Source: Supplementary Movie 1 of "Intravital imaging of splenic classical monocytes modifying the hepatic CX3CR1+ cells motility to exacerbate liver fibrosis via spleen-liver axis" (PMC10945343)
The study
The authors use a mouse model of liver fibrosis (repeated intraperitoneal CCl4 injections; corn oil as control) and ask whether the spleen influences the position and movement of CX3CR1+ cells in the liver. They combine spleen removal, cell transfer and imaging of living, anaesthetised mice.

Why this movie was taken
It compares four treatments in CX3CR1-GFP/+ mice, in which most monocytes and macrophages express GFP. Top left, oil + sham surgery; top right, oil + splenectomy (Spx); bottom left, CCl4 + sham; bottom right, CCl4 + Spx. Surgery was done before the eighth injection; the exposed liver was imaged about 24 h later. Green: CX3CR1-GFP cells. Red: hepatic vessels labelled with injected anti-CD31-AF647. Yellow or orange objects are not explained. Spinning disk confocal, 20×/0.75 NA. Each panel has its own clock, apparently min:s, starting at 00:00 and ending at 17:35, 15:01, 19:58 and 21:48 respectively, so panels are not time-matched. Scale bars 50 µm.

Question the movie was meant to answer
How are CX3CR1-GFP cells arranged, what shapes do they have and how do they move in the liver, and do these features differ among the four treatments?

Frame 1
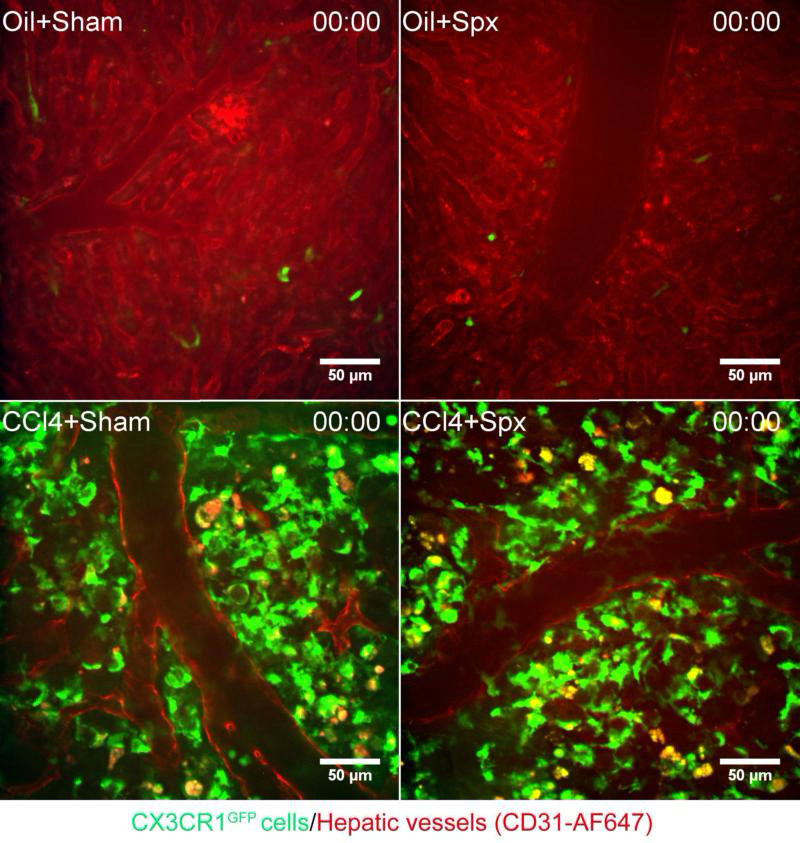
The liver's blood drains through sinusoids, thin-walled capillaries running between plates of hepatocytes, into larger veins. Monocytes travel in this blood and can enter tissue to become macrophages. Resident Kupffer cells largely lose CX3CR1 as they mature, so in this reporter GFP mainly marks monocytes and monocyte-derived macrophages. Both oil livers fit that resting state: a dense CD31-lined sinusoidal network surrounds a large vessel, with only a few scattered GFP cells, some small and compact, others slender or curved as if fitted along sinusoids.

CCl4 is converted by CYP2E1 into radicals that kill hepatocytes around central veins, and the damage recruits monocytes. Both CCl4 livers are packed with GFP cells in the parenchyma beside a large vessel, probably a central vein, while its lumen is almost free of them. Some cells in the sham liver form rings around dark centres, perhaps enclosing dying hepatocytes or lipid; many in the splenectomised liver look irregular or branched. Few sinusoids are visible, through damage or poorer labelling. The yellow-orange bodies may be autofluorescent, debris-laden phagocytes.

The spleen stores monocytes and sends signals to the liver, so removing it tests whether it shapes this infiltrate. Injury clearly dominates cell density here; movement cannot yet be judged.

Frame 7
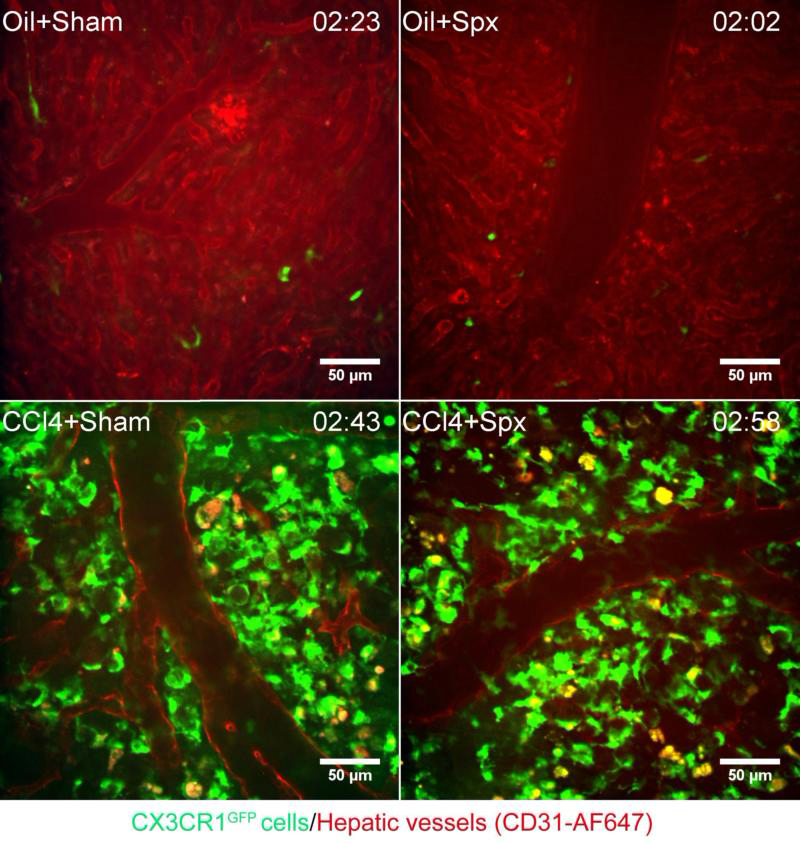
Over these two to three minutes, most CX3CR1-GFP cells hold their ground in all four livers. In both oil livers the brighter scattered cells stay at the same sites, as expected of cells lodged in or beside sinusoids; the vessel signal fades evenly without drift while GFP holds, so bleaching, not vessel loss, explains it.

The CCl4 infiltrate is also anchored. The ring-shaped cells of the sham liver keep enclosing the same dark centres, which fits macrophages held at injury sites, perhaps while handling dead hepatocytes, although engulfment is not shown.

The exceptions are at the veins. In the sham CCl4 liver, one small GFP cell can be followed up the lower vein, covering about 25 µm at roughly 11 µm/min before it dims; another sits at the wall for two samples, then may have moved on. These are probably blood monocytes crawling on the endothelium. In the splenectomised CCl4 liver, a compact cell creeps about 10 µm along the vein wall and a second rounds up on the CD31-labelled wall line, so wall contact and slow movement occur without a spleen. Neither liver shows a clear crossing.

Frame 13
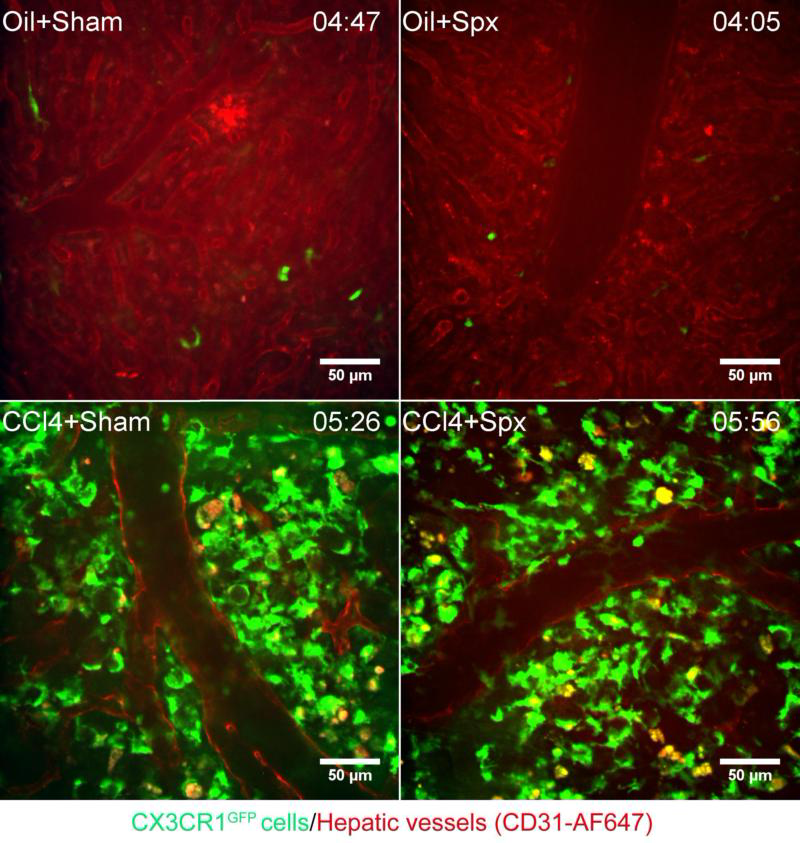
The CX3CR1-GFP population now separates more clearly into an anchored tissue pool and a sparse mobile pool at the veins. In the sham CCl4 liver, a round cell appears in the side branch, then at its junction with the main vein, then at successive sites up the trunk over about 80 s. If this is one cell, it covers roughly 20-55 µm per half minute, far slower than free flow, so it is probably held back by the endothelium while rolling or crawling. Its route from branch to trunk would suit a tributary draining into a central vein, but separate cells could look the same. Another cell clings to the upper wall and creeps about 8 µm the opposite way.

In the splenectomised CCl4 liver, two compact cells move along the same vein wall in opposite directions: one covers about 20 µm (7 µm/min) after leaving the wall line toward the lumen side, the other about 13 µm (4 µm/min). In projection, the first could be entering the lumen or crawling over the vein's curved roof.

Tissue macrophages and the brighter oil-liver GFP cells stay put. In the oil-splenectomy liver, CD31-rich, GFP-negative bodies pass through the large vessel and lodge briefly among the sinusoids.

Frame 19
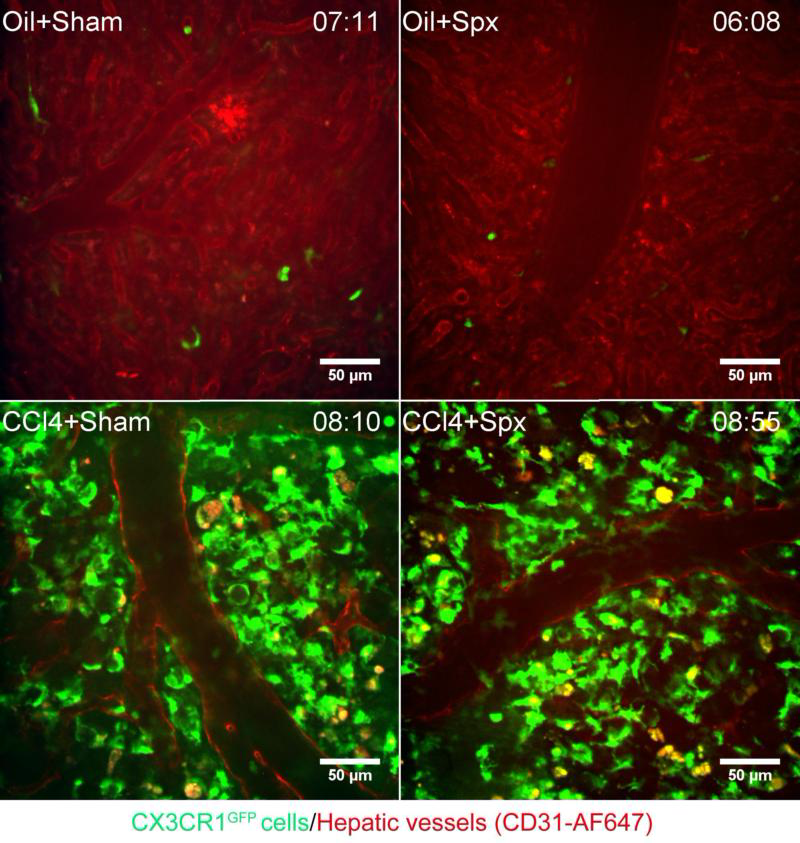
The blood-borne CX3CR1-GFP cells now look more like crawlers than passengers. In the sham CCl4 liver, what appears to be one round cell moves up the main vein and leaves the field after about two minutes, covering roughly 55 µm in uneven steps of about 6-25 µm per half minute. Leukocytes elsewhere usually roll at many micrometres per second, so this pace and the earlier cell's fit crawling better than the rolling I allowed. It lies mid-lumen in the image, probably on the roof or floor of the vein. Lower down, another cell comes along a small CD31-lined tributary and then stops at its opening into the side branch for more than 80 s, as if pausing on its way from the capillary bed to the vein.

In the splenectomised CCl4 liver, the two wall cells part ways: one creeps about 7 µm and remains, while the other turns back to the CD31-labelled wall line and fades from view, having perhaps left the focal plane or entered the wall. In the oil-sham liver, a small round cell appears and then stays put, probably a monocyte arrested in a sinusoid. The dense tissue infiltrates remain anchored, including the ring-shaped macrophages.

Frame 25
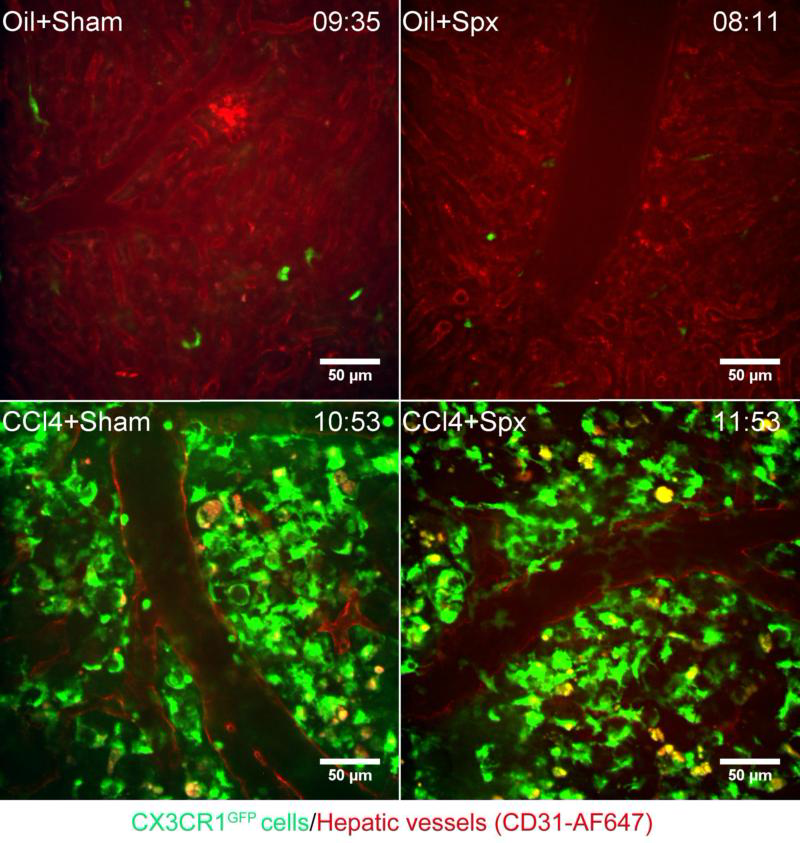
CX3CR1-GFP cells in the injured veins now pause at the wall as well as move along it. In the sham CCl4 liver, one compact cell appears on the main vein's endothelium and holds its site for at least 80 s. Another appears where the side branch joins the trunk and shifts only about 10-15 µm over the same time. A cell seen lower in the branch one sample earlier could be the same one, slowing from about 70 µm per half minute. Firm adhesion, probably through integrins on inflamed endothelium, would explain such stops, and slower local flow at the junction could help. An elongated cell at the opposite wall is seen only briefly, and no cell visibly crosses.

The splenectomised CCl4 liver's wall cell also stays put, so lasting wall contact is possible without a spleen. In the oil-sham liver, the small round cell I called arrested has left its site, so that stop was temporary. Tissue macrophages remain anchored.

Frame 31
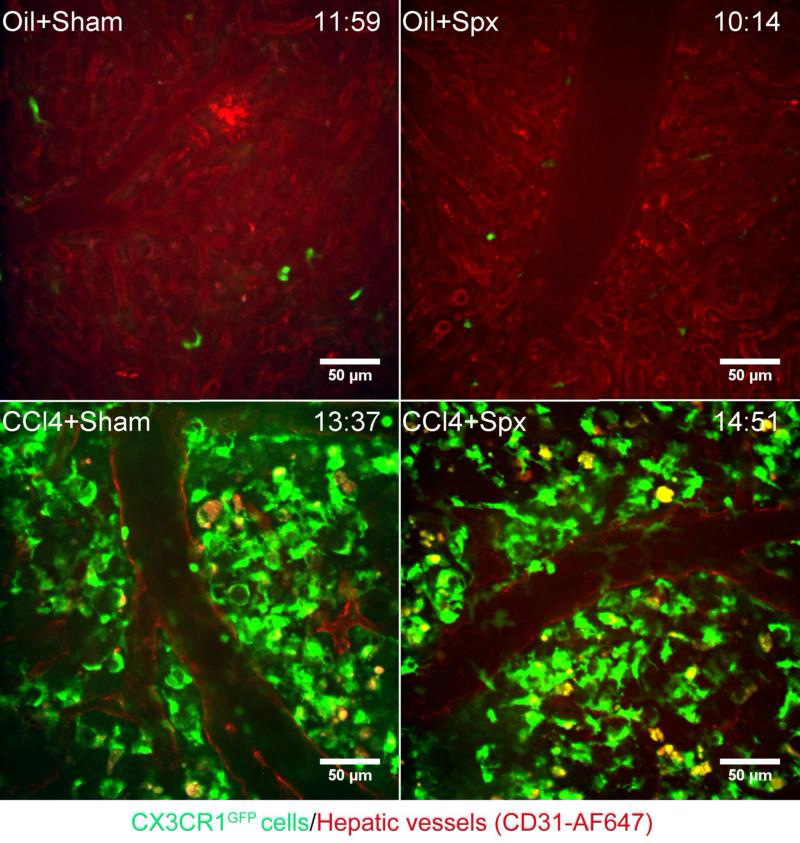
CX3CR1-GFP cells in the sham CCl4 vein alternate between pausing and crawling. The cell slowing at the side-branch junction moves on, covering about 8 and then 26 µm per half minute along the trunk wall before it is lost, so its pause was not a lasting arrest. On the opposite wall, a cell advances about 24 µm in one interval, then at most 2-3 µm in each of the next two, as if its adhesion were strengthening.

The compact cell on the upper left wall stays attached for the whole 2.7 min but creeps about 10-12 µm the other way, while the tissue around it stays fixed. Opposite directions on one vein suggest active crawling rather than drag by flow, probably by integrin-based traction. At the side branch, a dim cell just outside the wall shifts about 25 µm onto its CD31-lined edge, brightens, rounds up and is gone by the next sample. It could be a tissue cell entering the blood, or a crawler coming into focus.

In the splenectomised CCl4 liver, the wall cell creeps about 5 µm until it touches an elongated neighbour on the same wall, but its outline stays traceable. Tissue macrophages and the oil livers' GFP cells remain lodged.

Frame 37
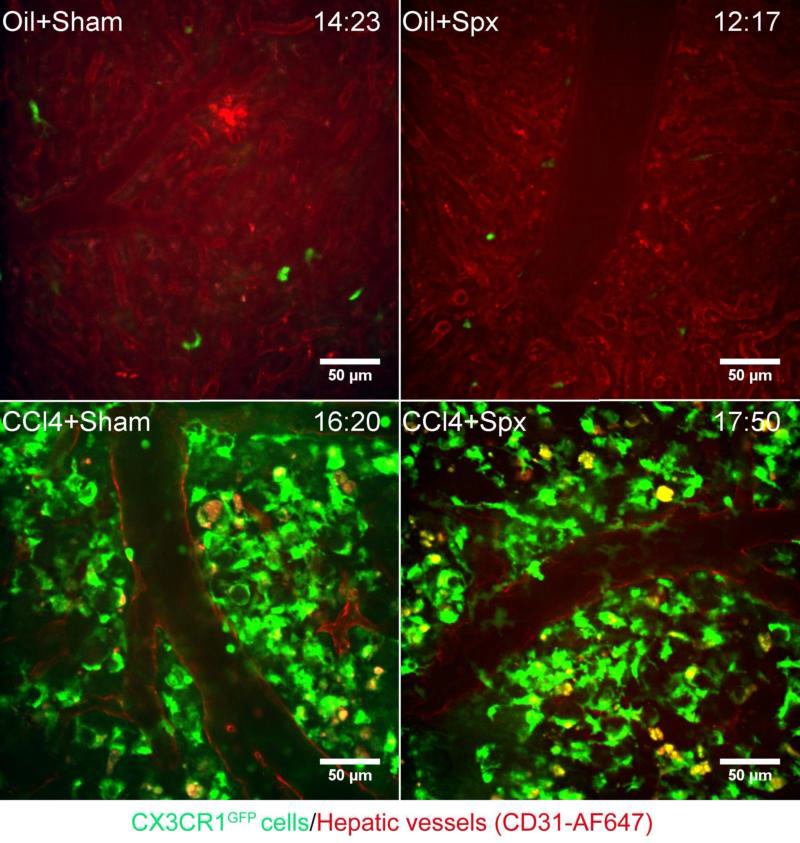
The CX3CR1-GFP cell on the left wall of the sham CCl4 vein behaves like a patrolling monocyte: it stays attached and creeps another 18 µm or so in 2.7 min, toward the side-branch junction and against the usual direction of the crawlers. That is about 7 µm/min, a little faster than before. In uninfected mouse livers, CX3CR1-GFP, Ly6C-low monocytes crawl in sinusoids at 7 µm/min on average, regardless of flow direction (PMC4072804), and patrolling elsewhere depends on the integrin LFA-1 (PMC5742122); the mechanism here is a guess.

The opposite-wall cell I thought was strengthening its adhesion holds for about 54 s, then vanishes within one sample. It may have detached or left focus; crossing is not shown. Farther down that wall, another cell holds for nearly a minute before shifting up about 8 µm, and a second appears below it, so their later identities are uncertain. Round cells also come and go in the upper lumen.

In the splenectomised CCl4 liver, the wall cell bends into a C against its elongated neighbour, then presses closely along it, so the two look like one cluster. Such contact could be adhesion or exchange between a blood monocyte and a wall macrophage; the frames show only that they touch. Tissue macrophages and most oil-liver cells stay put.

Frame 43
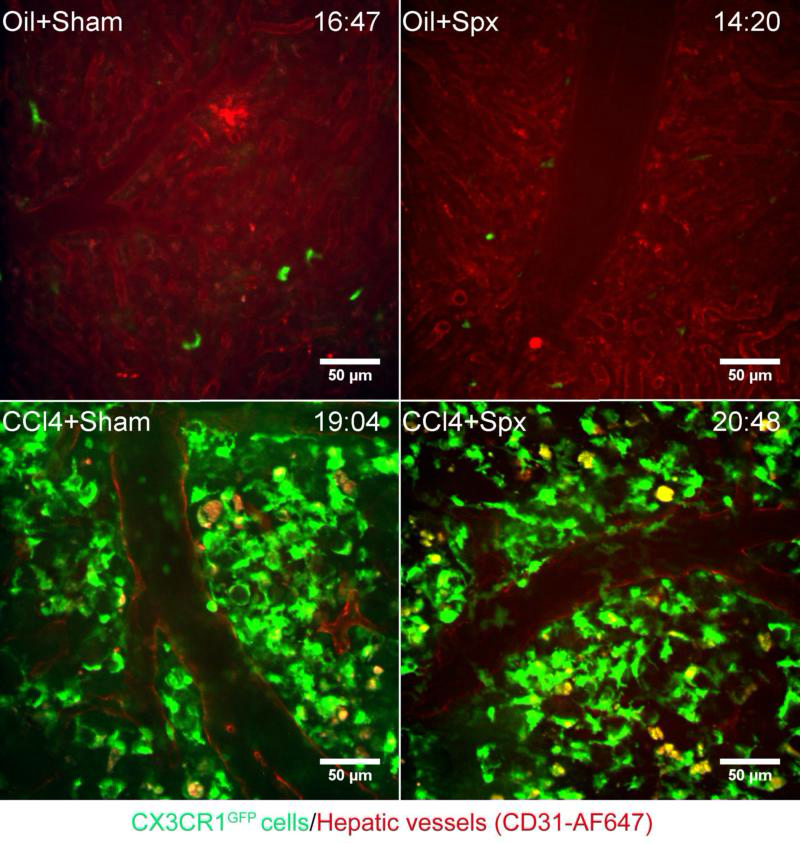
CX3CR1-GFP cells in the sham CCl4 vein still bind its wall reversibly, and two of them meet there. A round cell climbs to join a fainter one on the trunk wall; a bright cell then holds that site for over a minute while a fainter one edges farther up. In the next sample the lower site is empty and a single bright cell sits about 19 µm higher. Either the round cell jumped ahead or the fainter one brightened as the other left, so a stop-and-go track of about 14 µm/min holds only if this is one cell.

The cell I compared to a patrolling monocyte stops creeping, holds for about 80 s, then disappears within one sample. It may have detached, left focus or crossed unseen, so sustained patrol is no longer supported.

In the splenectomised CCl4 liver, the wall cell slides past its elongated neighbour and separates as a round cell about 17 µm from it, so their contact was temporary. A burst of blurred round cells also fills its lumen for one sample.

In the oil-splenectomy liver, a GFP-negative, CD31-rich body lodges near the end of the large vessel for two samples; it could be a leukocyte or platelet clump, since both carry CD31. A similar body appears once at the sham CCl4 junction. Tissue macrophages stay anchored.

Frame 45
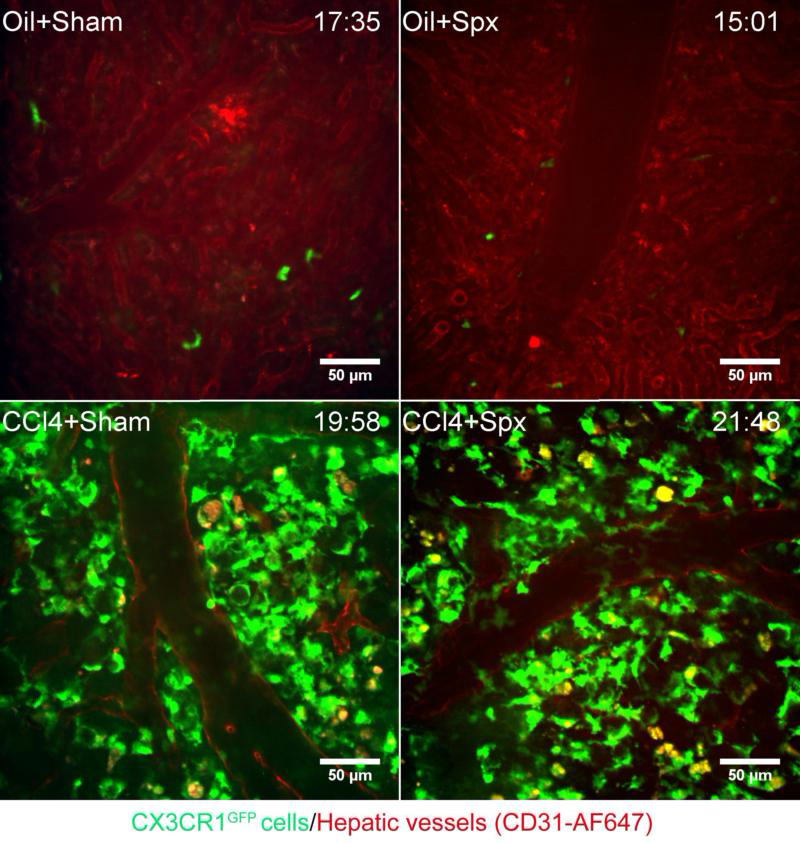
CX3CR1-GFP cells end the movie still touching the vein wall in both CCl4 livers. In the sham vein, the adherent cell holds its site for the full 54 s, moving no more than 2-3 µm, while its profile shrinks from about 10 to 8 µm. It may be flattening, sinking out of focus or starting to cross, or a second cell beside it may have left; no crossing is seen. A brighter round cell appears in the upper lumen for one sample, and fainter ones come and go.

In the splenectomised vein, the round cell that slid past its neighbour creeps about 4 µm farther along the wall and spreads again. If it is the cell present at the start, it has travelled about 65 µm in 22 min, roughly 3 µm/min, so sustained wall crawling does not require the spleen.

In the oil-splenectomy liver, the CD31-rich body stays lodged, so it is held more firmly than two samples suggested; a second such body appears briefly nearby.

Tissue macrophages stay anchored. Overall, injury sets cell density, while the open lumen of the sham vein shows more cells than the splenectomised one. That would fit the spleen supplying or mobilising monocytes, but one field per treatment cannot separate this from local differences in vessel, flow or focus.

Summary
CCl4 injury fills the liver with CX3CR1-GFP cells, probably monocyte-derived macrophages, which then work mostly in place. Both CCl4 livers are densely infiltrated at 00:00, while the oil livers hold only scattered cells, mostly fitted along sinusoids. Nearly all tissue cells keep their sites to the end (17:35 and 15:01 in oil + sham and oil + splenectomy; 19:58 and 21:48 in CCl4 + sham and CCl4 + splenectomy), changing outline at most.

A sparse mobile pool uses the vein wall in both CCl4 livers. In the sham vein, round GFP cells pass or crawl up the vein around 05:26, pause at its wall and side-branch junction by 10:53, and one creeps the opposite way until about 16:20. Others meet on the wall, and one is still attached at 19:58. In the splenectomised vein, one compact cell creeps along the wall, touches an elongated neighbour from about 13:22, slides past it and separates by 20:48. A second moves the other way from about 01:29 and returns to the wall line by 07:55. This fits monocytes alternately adhering and releasing, though no crossing is clearly seen.

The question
The movie answers it partly. The effect of CCl4 on arrangement is clear throughout: dense infiltrate against scattered cells, with or without a spleen. Shape does not differ clearly: ring-shaped cells catch the eye in CCl4 + sham and irregular ones in CCl4 + splenectomy, but typical roundness is almost equal, and in a second movie of the same treatments the sham cells look more branched. Tissue cells hardly travel in any treatment. Slow wall crawling occurs in both CCl4 livers. GFP cells in the open lumen are seen about two to seven times more often per area in the sham vein, depending on the brightness cut-off. With one field per treatment, different vessels and unmatched clocks, a spleen effect on shape or movement remains unproven; subtle tissue motility would need faster, three-dimensional tracking.

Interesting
1. Cells creep in opposite directions along one vein in both CCl4 livers: one at about 7 µm/min against the usual direction in sham, and a pair at about 4 and 7 µm/min after splenectomy. Ly6C-low monocytes in uninfected liver sinusoids average 7 µm/min regardless of flow (PMC4072804), so this could be patrolling. I am confident of the motion, less so of some cell identities. Faster imaging with a flow tracer, Ly6C labelling and LFA-1 blockade would test it.

2. Ring-shaped GFP cells enclose the same dark centres throughout. They may be clearing dead hepatocytes or lipid, as macrophage crowns do in fatty liver (PMC3859576). Persistence is clear; function is a guess. Cell-death and lipid dyes, three-dimensional imaging and blockade of efferocytosis receptors would separate these possibilities.

3. CD31-rich, GFP-negative bodies recur in oil + splenectomy: they pass or lodge briefly from 03:24, and one stays from 14:00 to 15:01. One also appears for a single sample in CCl4 + sham, so they are not peculiar to splenectomy. Platelet counts often rise after splenectomy (PMC11484462), so platelet clumps are possible, but leukocytes or antibody aggregates are too. Confidence in their identity is low. CD41 and CD45 labelling, isotype controls and more animals would decide.

